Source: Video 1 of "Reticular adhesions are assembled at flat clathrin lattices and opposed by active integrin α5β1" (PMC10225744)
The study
The authors work with cultured human cells and ask how the extracellular matrix under a cell relates to clathrin structures on its lower membrane and to integrin-based adhesions. They distinguish short-lived clathrin-coated pits (tracked for 20 to 120 s) from flat clathrin lattices (bright, lasting longer than 120 s).

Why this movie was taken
It compares dish coatings. U2OS cells carry a GFP tag on the endogenous AP2 sigma subunit (AP2S1), a marker of clathrin structures. Cells attached for 16–20 h in serum-containing medium, then were filmed by TIRF microscopy, which shows only the membrane near the glass. Eight labelled panels, each a separate dish: top row, fibronectin, non-coated, PLL (poly-L-lysine), BSA; bottom row, vitronectin, collagen I, collagen IV, laminin 111. PLL and BSA are non-matrix controls. The display appears inverted, so AP2-GFP signal is dark on a light background. One frame per second for about 5 min; a clock is printed at lower right. No scale bar is visible.

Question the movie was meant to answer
Do the number, brightness and lifetime of AP2 spots differ between coatings, and if so how?

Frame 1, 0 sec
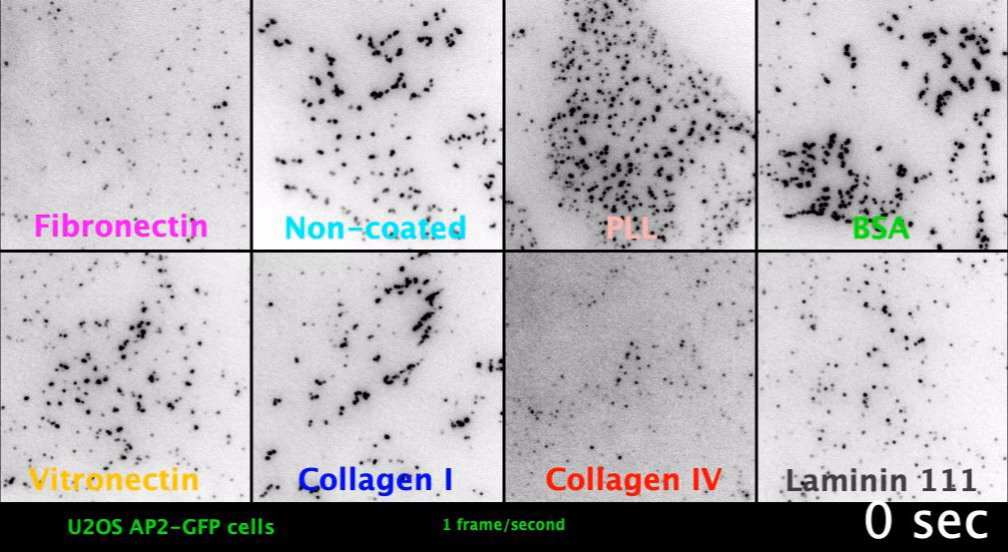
These U2OS cells sit on the glass by integrins, and their lower membrane is where AP2 gathers cargo receptors, binds PI(4,5)P2 and recruits clathrin. A typical pit then curves, is cut off by dynamin and loses its coat within a minute or two; a flat lattice instead stays on the membrane. In other work, flat lattices are often rich in integrin αvβ5, whose ligand vitronectin is abundant in serum, whereas fibronectin is bound largely by α5β1. The experiment asks whether the matrix a cell grips biases it toward pits or lattices.

After 16–20 h of attachment, the cells already differ. On fibronectin, AP2 forms sparse, mostly faint spots, and on collagen IV and laminin 111 it is also mainly in small, scattered ones. On non-coated glass and BSA, AP2 is concentrated in large, intense, often touching patches grouped under parts of the cell, as expected of lattices. The PLL cell carries the densest population, mixed in size, ending at its visible margin. Vitronectin and collagen I cells have both small spots and clusters. Serum vitronectin adsorbed to the control surfaces could probably support their patches. Each dish is one field, possibly scaled separately, and lifetime cannot be read from one frame, so calling these lattices remains provisional.

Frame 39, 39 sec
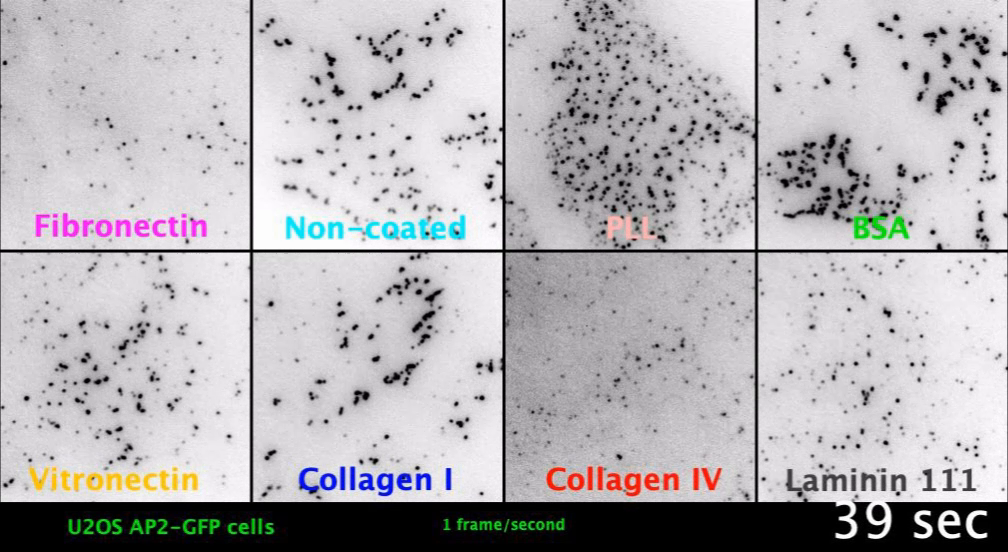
The cells are now showing two turnover regimes. On laminin 111, AP2 assembles and leaves within tens of seconds: a short row of spots mid-cell strengthens over the first 20 s and then weakens, spots nearby fade out, and others appear at new sites. The fibronectin and collagen IV cells also exchange many of their spots. This fits coated pits that recruit AP2, then bud and uncoat, though AP2 alone cannot separate productive budding from abortive disassembly.

On non-coated glass and BSA, most large patches hold their place, with modest changes in outline and intensity, as does much of the collagen I arc. AP2 molecules may still exchange within a patch that stays put. Vitronectin and PLL cells do both, keeping many strong spots while fainter ones change. Persistence over 39 s supports the lattice reading but falls short of the 120 s criterion, so these patches could still prove to be slow pits or sites of repeated budding.

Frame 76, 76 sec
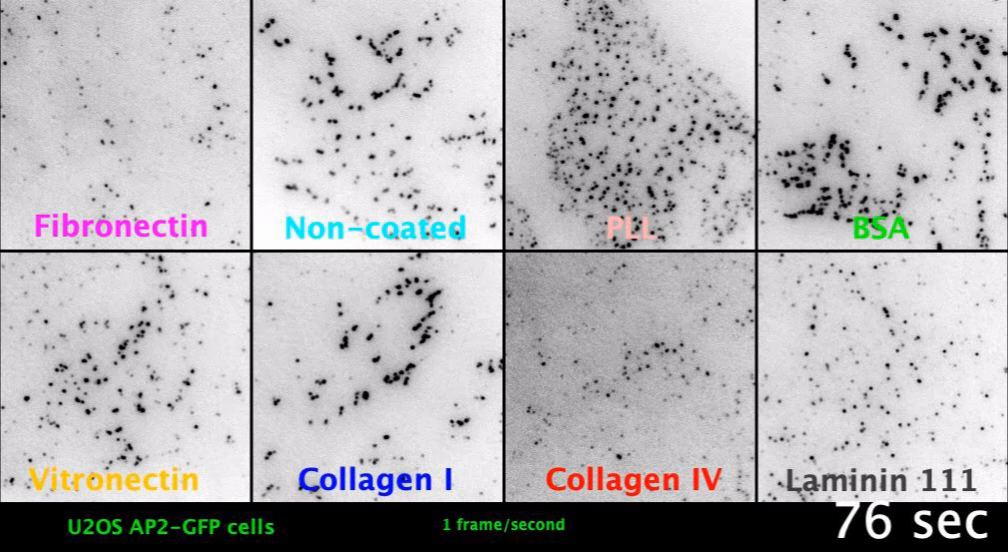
The two regimes are separating further. In the fibronectin, collagen IV and laminin 111 cells, AP2 keeps assembling at some sites while leaving others: the mid-cell spots on fibronectin weaken as others strengthen nearer the side, and a collagen IV row gains AP2 by about 57 s and remains. On laminin 111, the dense spots low in the field fade. One mid-cell site there weakens by about 57 s, then strengthens again, so some membrane sites may be reused, perhaps because adaptors or PI(4,5)P2 linger.

By contrast, the BSA and non-coated cells keep most large patches in place, and the collagen I arc holds too. Some BSA patches thin or shrink, which could reflect partial disassembly, budding from their edges or photobleaching. Vitronectin and PLL cells remain mixed, with strong spots holding while finer neighbours change. The persistent patches have now lasted 76 s, still within the pit range, so the lattice reading is stronger but not settled.

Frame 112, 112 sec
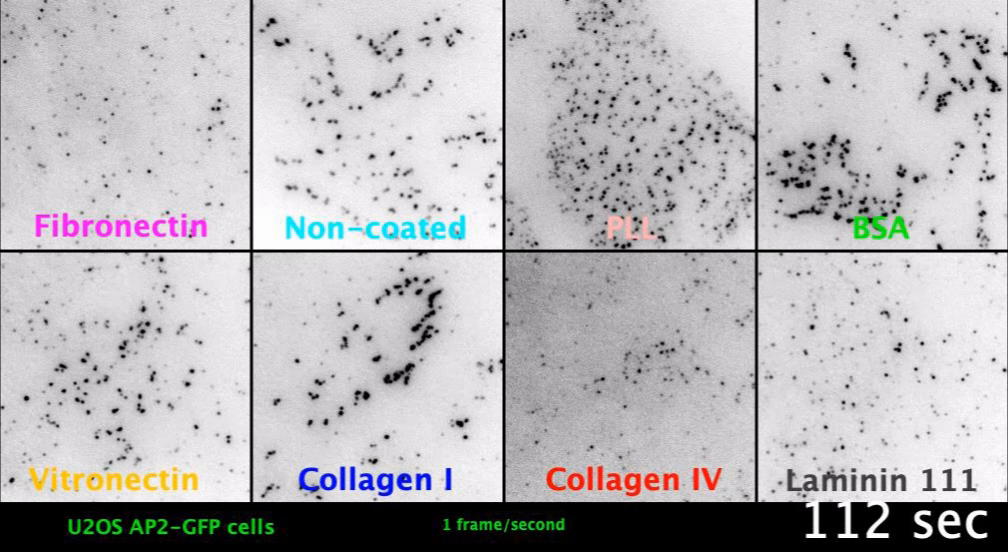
On fibronectin and laminin 111, the cells have replaced much of their visible AP2 population within 36 s, as expected if most sites are pits that assemble, mature and lose their coats. In the fibronectin cell, the mid-cell and lower spots fade while a small group near the side gains AP2. On laminin 111, the upper row breaks up as a few sites strengthen mid-cell, and total AP2 spot signal falls by about a quarter. The collagen IV row exchanges some spots, yet its region holds nearly the same AP2 about 55 s after gaining it.

The collagen I arc does more than stay: its side gains about a third more AP2 since 76 s while some patches beside it shrink, so a lattice-like patch can still load AP2. The patches on BSA and non-coated glass and many PLL spots also hold their places, now for 112 s, but all three cells dim, to about 55–70% of their starting AP2 signal. Bleaching may contribute, but non-coated chains along one side lose over 40% in this interval while those near the lower margin lose little. Local AP2 loss, by edge disassembly or budding, probably adds. Vitronectin keeps most of its strong spots. The lasting patches are just short of the 120 s cutoff.

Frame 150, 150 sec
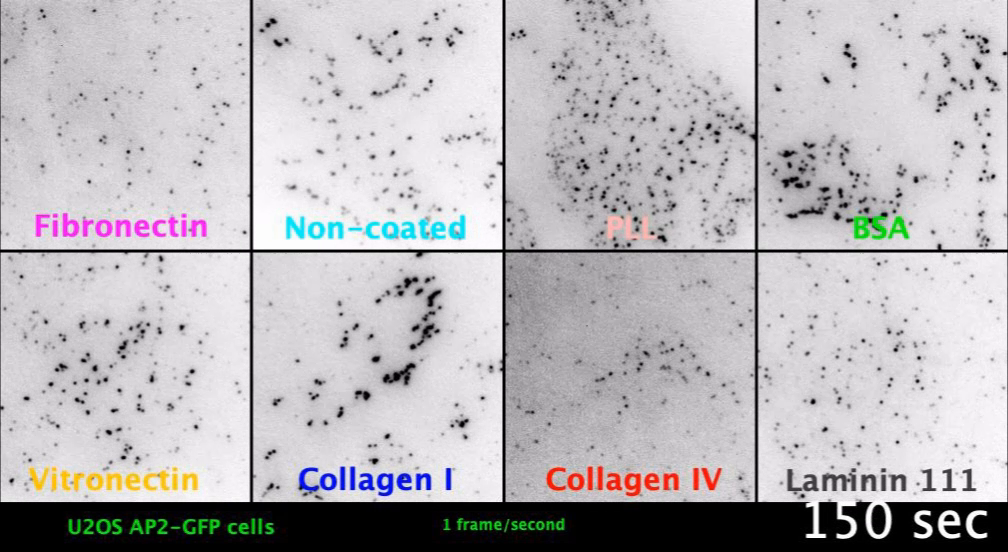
The anchored AP2 patches have now outlasted the study's 120 s cutoff, so flat lattices are the better reading in five of the dishes. About 65–75% of the sites that held AP2 at the start still hold it at 120 s on non-coated glass, PLL, BSA, vitronectin and collagen I, against about 28% on collagen IV, 15% on fibronectin and 8% on laminin 111. Repeated budding at fixed sites is still possible, because AP2 does not show curvature or scission. Persistence does not mean constant AP2: the BSA cell's upper group thins, and most non-coated patches, upper and lower, fade where they stand while a few at the upper corner stay strong. The PLL cell dims too. Such unevenness suggests that some patches disassemble or that the membrane there lifts slightly out of the TIRF field, on top of any bleaching.

The fibronectin cell has largely cleared its side group while sites nearer mid-cell gain AP2. On laminin 111, one member of a strong mid-cell pair weakens after about 137 s while its partner stays strong, and a site lower down assembles from almost nothing at 120 s, consistent with pit turnover. The collagen IV row lengthens into a loose arc as AP2 assembles at its ends, so pits may favour that region.

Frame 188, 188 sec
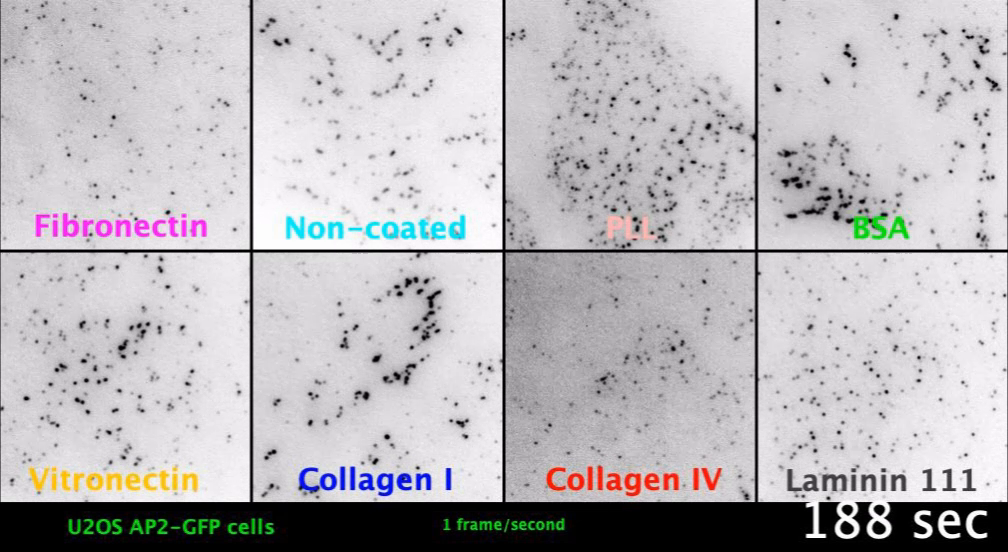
The laminin 111 cell keeps starting new AP2 sites as older ones finish. A mid-cell pair stays strong until about 175 s, then weakens by 182 s, while many small spots gather below it. Turnover at neighbouring sites is therefore out of step, as expected if each pit matures on its own schedule. The fibronectin cell again exchanges much of its sparse population. On collagen IV, AP2 leaves parts of the loose arc but strengthens at a cluster near one end and a site near the other. The region thus outlasts its individual spots, perhaps because lipid, cargo or adhesion there favours new pits.

The collagen I arc and the core of the lower BSA group still hold at 188 s, which strengthens the lattice reading. The BSA group's upper part fades while the row along its lower side stays strong, so AP2 retention differs within one cluster, probably through local disassembly or changing contact with the glass. The vitronectin cell keeps a strong diagonal group amid changing spots, and PLL remains mixed.

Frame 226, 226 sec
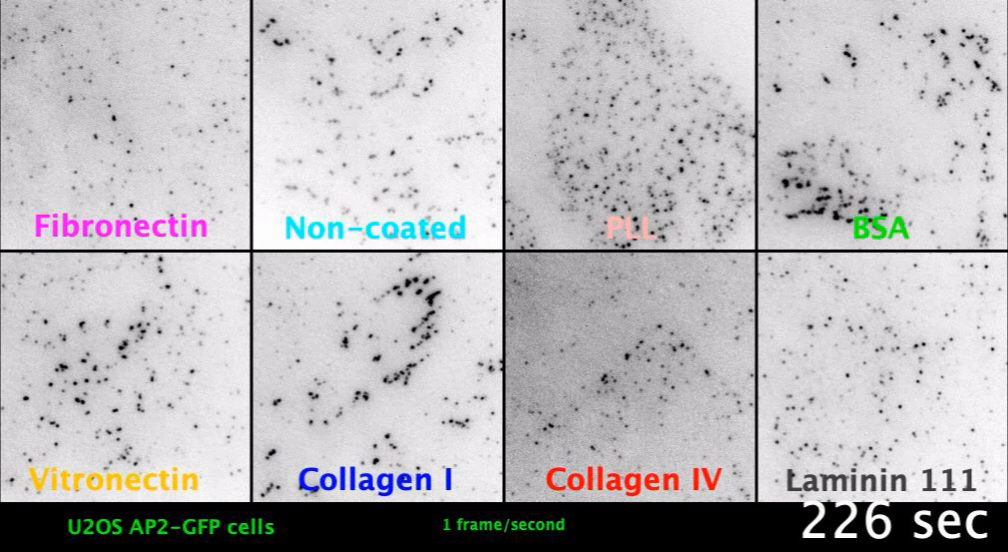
The laminin 111 cell completes another round of pit turnover. The small AP2 spots that had gathered below mid-cell thin out markedly by about 207 s, while a few sites higher up strengthen and stay visible to about 220 s. One lower site loads AP2 until 220 s and then loses over a third of it within about 6 s, a fast drop that fits budding and uncoating at a site that keeps or quickly regains some coat; partial disassembly would look similar. On collagen IV, the cluster near one end of the arc dips by about 207 s but has recovered by 226 s, while sites along the arc's crest, shoulder and far tip gain AP2, so the favoured region is renewed again, partly with different spots. The fibronectin population stays sparse and changing.

The core of the lower BSA group and much of the collagen I arc now persist to 226 s, well beyond the lattice cutoff. Both weaken in places: the collagen I arc's upper part stays strong while its side and lower end thin. Bleaching may contribute, but this uneven loss suggests that lattices also shed AP2 locally. The vitronectin cell keeps most of its strong spots. Non-coated and PLL cells retain many sites, but with only about a quarter to a third of their starting AP2 signal.

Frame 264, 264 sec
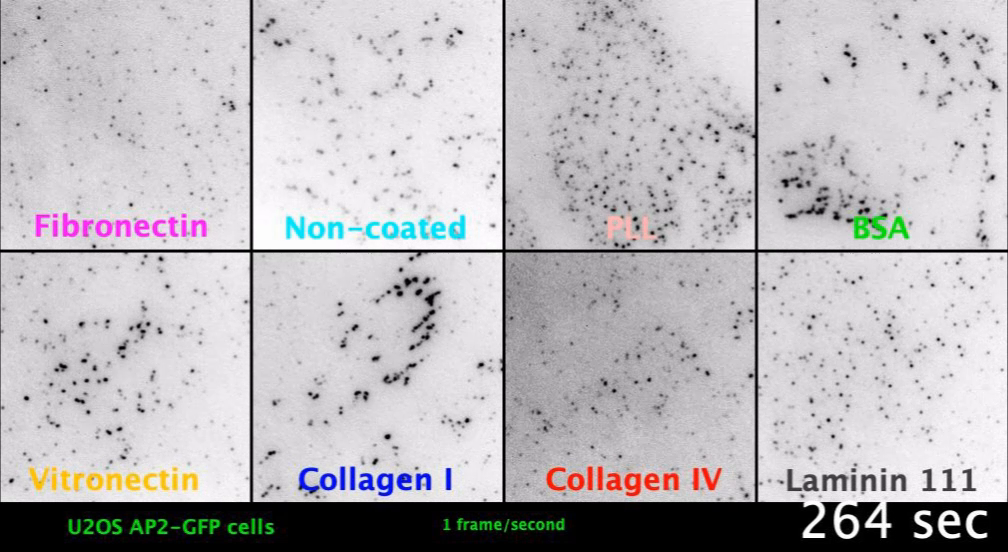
The laminin 111 cell goes through another staggered round of AP2 turnover. A mid-cell pair peaks near 232 s and weakens by 239 s, while a short column above it gains AP2 from about 245 s and is still strong at 264 s. The small spots along the cell's lower region thin out as a few stronger sites assemble among them, consistent with pits maturing independently. On collagen IV, the arc that kept being renewed now loses about a third of its AP2, and a small group assembles near the side from about 245 s, so the favoured region is itself probably temporary. The fibronectin cell likewise loses its mid-cell spots and gains a group near the side.

The collagen I arc and lower BSA row remain anchored at 264 s, more than twice the lattice cutoff. The top and side of the collagen I arc regain some of the AP2 they had lost, which bleaching cannot produce; renewed AP2 loading or closer contact with the glass could. The non-coated cell's upper-corner patches stay its strongest, though they now lose AP2 at about the same rate as its middle and lower ones, which are still visible in place. Vitronectin keeps its diagonal group, and PLL keeps about half of its original sites, much dimmer, among changing ones.

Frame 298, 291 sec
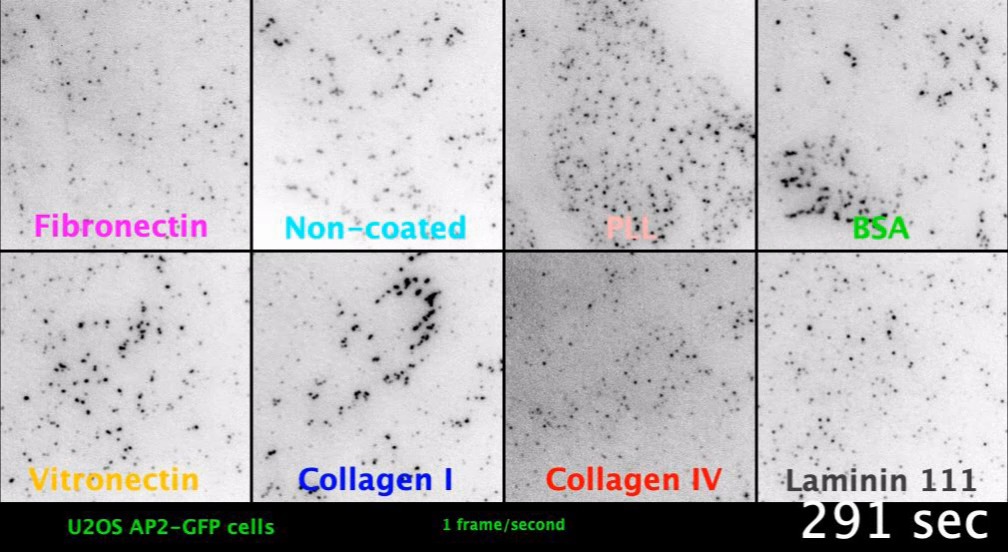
The laminin 111 cell is still renewing its pits. Several strong AP2 sites in its lower region fade by 291 s, some by about 272 s, while one site toward the side keeps strengthening until about 288 s. The short column that gained AP2 near 245 s is down to two strong spots. The upper one dims until about 270 s and then recovers, so this looks less like one pit than like AP2 assembling again at or beside a used site. The fibronectin cell clears its side group as sites on the opposite side gain AP2, and collagen IV loses more of its arc but keeps its newer side group.

The BSA lower group remains, but its lower row thins while patches above it regain AP2. Bleaching cannot explain that gain; local AP2 reloading or closer membrane contact could. The collagen I arc holds above and thins below, and vitronectin keeps its diagonal group.

Across these fields, fibronectin, collagen IV and laminin 111 go with small, short-lived structures, whereas BSA, non-coated glass, PLL, vitronectin and collagen I all keep half or more of their original AP2 sites to the end, beside changing spots. That persistence separates the dishes more cleanly than number does. One field per dish cannot establish coating as the cause.

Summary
U2OS cells use AP2 to gather cargo and clathrin on their lower membrane, either in pits that bud and uncoat or in flat lattices that stay. At 0 s, after 16–20 h of attachment, the cells already differed. AP2 was in small, scattered spots on fibronectin, collagen IV and laminin 111, but formed large, grouped patches on non-coated glass, BSA and part of collagen I. PLL and vitronectin cells had mixed sizes.

By 39–76 s the first three cells were exchanging many spots at staggered times, consistent with pit turnover. In the other five, most starting sites passed the 120 s cutoff, and half or more still held AP2 at 291 s. Their AP2 was not constant: non-coated, BSA and PLL cells dimmed to about a quarter to a third of their starting signal, patch by patch, while the collagen I arc at times gained AP2. Bleaching may contribute to the dimming but does not explain its unevenness or the gains. The cells maintained differing mixtures rather than switching state. In HeLa cells αvβ5 is needed for such plaques, and vitronectin coating increases large, stable clathrin structures (PMC6148028); serum vitronectin on the control surfaces probably acts similarly here, but neither molecule was imaged.

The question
Partly. Number, brightness and lifetime all differ between these fields, but not in parallel. Spots are most numerous on PLL and fewest on fibronectin and collagen IV, yet laminin 111 has about as many as collagen I. The largest, most intense patches are on BSA, non-coated glass and collagen I (0 s). Lifetime splits the dishes in two: about 65–75% of starting sites still hold AP2 at 120 s on non-coated glass, PLL, BSA, vitronectin and collagen I, against about 28% on collagen IV, 15% on fibronectin and 8% on laminin 111. So an added matrix does not act uniformly: fibronectin goes with few lattices, vitronectin and collagen I with many. One field per dish, possibly separate display scaling and bleaching prevent attributing this to coating alone. The study's patterned-dish movie supports a local effect: in one field, large patches persist for over 300 s on bare glass beside small, exchanging spots on fibronectin.

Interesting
1. The BSA cell loses AP2 unevenly within one lower group. The upper part falls to about a quarter by 264 s and then partly recovers by 291 s, while patches just below keep about three quarters. Lattices may locally shed and reload AP2, or membrane contact may change. I am confident of the unevenness, not the cause. Imaging AP2 with clathrin, dynamin and a membrane marker, plus FRAP, would test it.

2. The collagen IV cell repeatedly renews AP2 in one region, as a row, then a loose arc (76–226 s), before it loses about half by 291 s. Local lipid, cargo or adhesion may create a temporary pit hotspot; consecutive pits at single sites are known in other cells (PMC2731173). Confidence is moderate; test clustering against randomised positions and image a PI(4,5)P2 sensor.

3. The collagen I cell arranges lasting patches in an arc that holds throughout, and parts of it gain AP2 at 76–130 s and again by 264 s. An adhesion or cell-edge pattern might position lattices that keep loading AP2. The arc is clear, but its cause is a guess; co-image integrin αvβ5, active β1 and actin, then block each integrin.

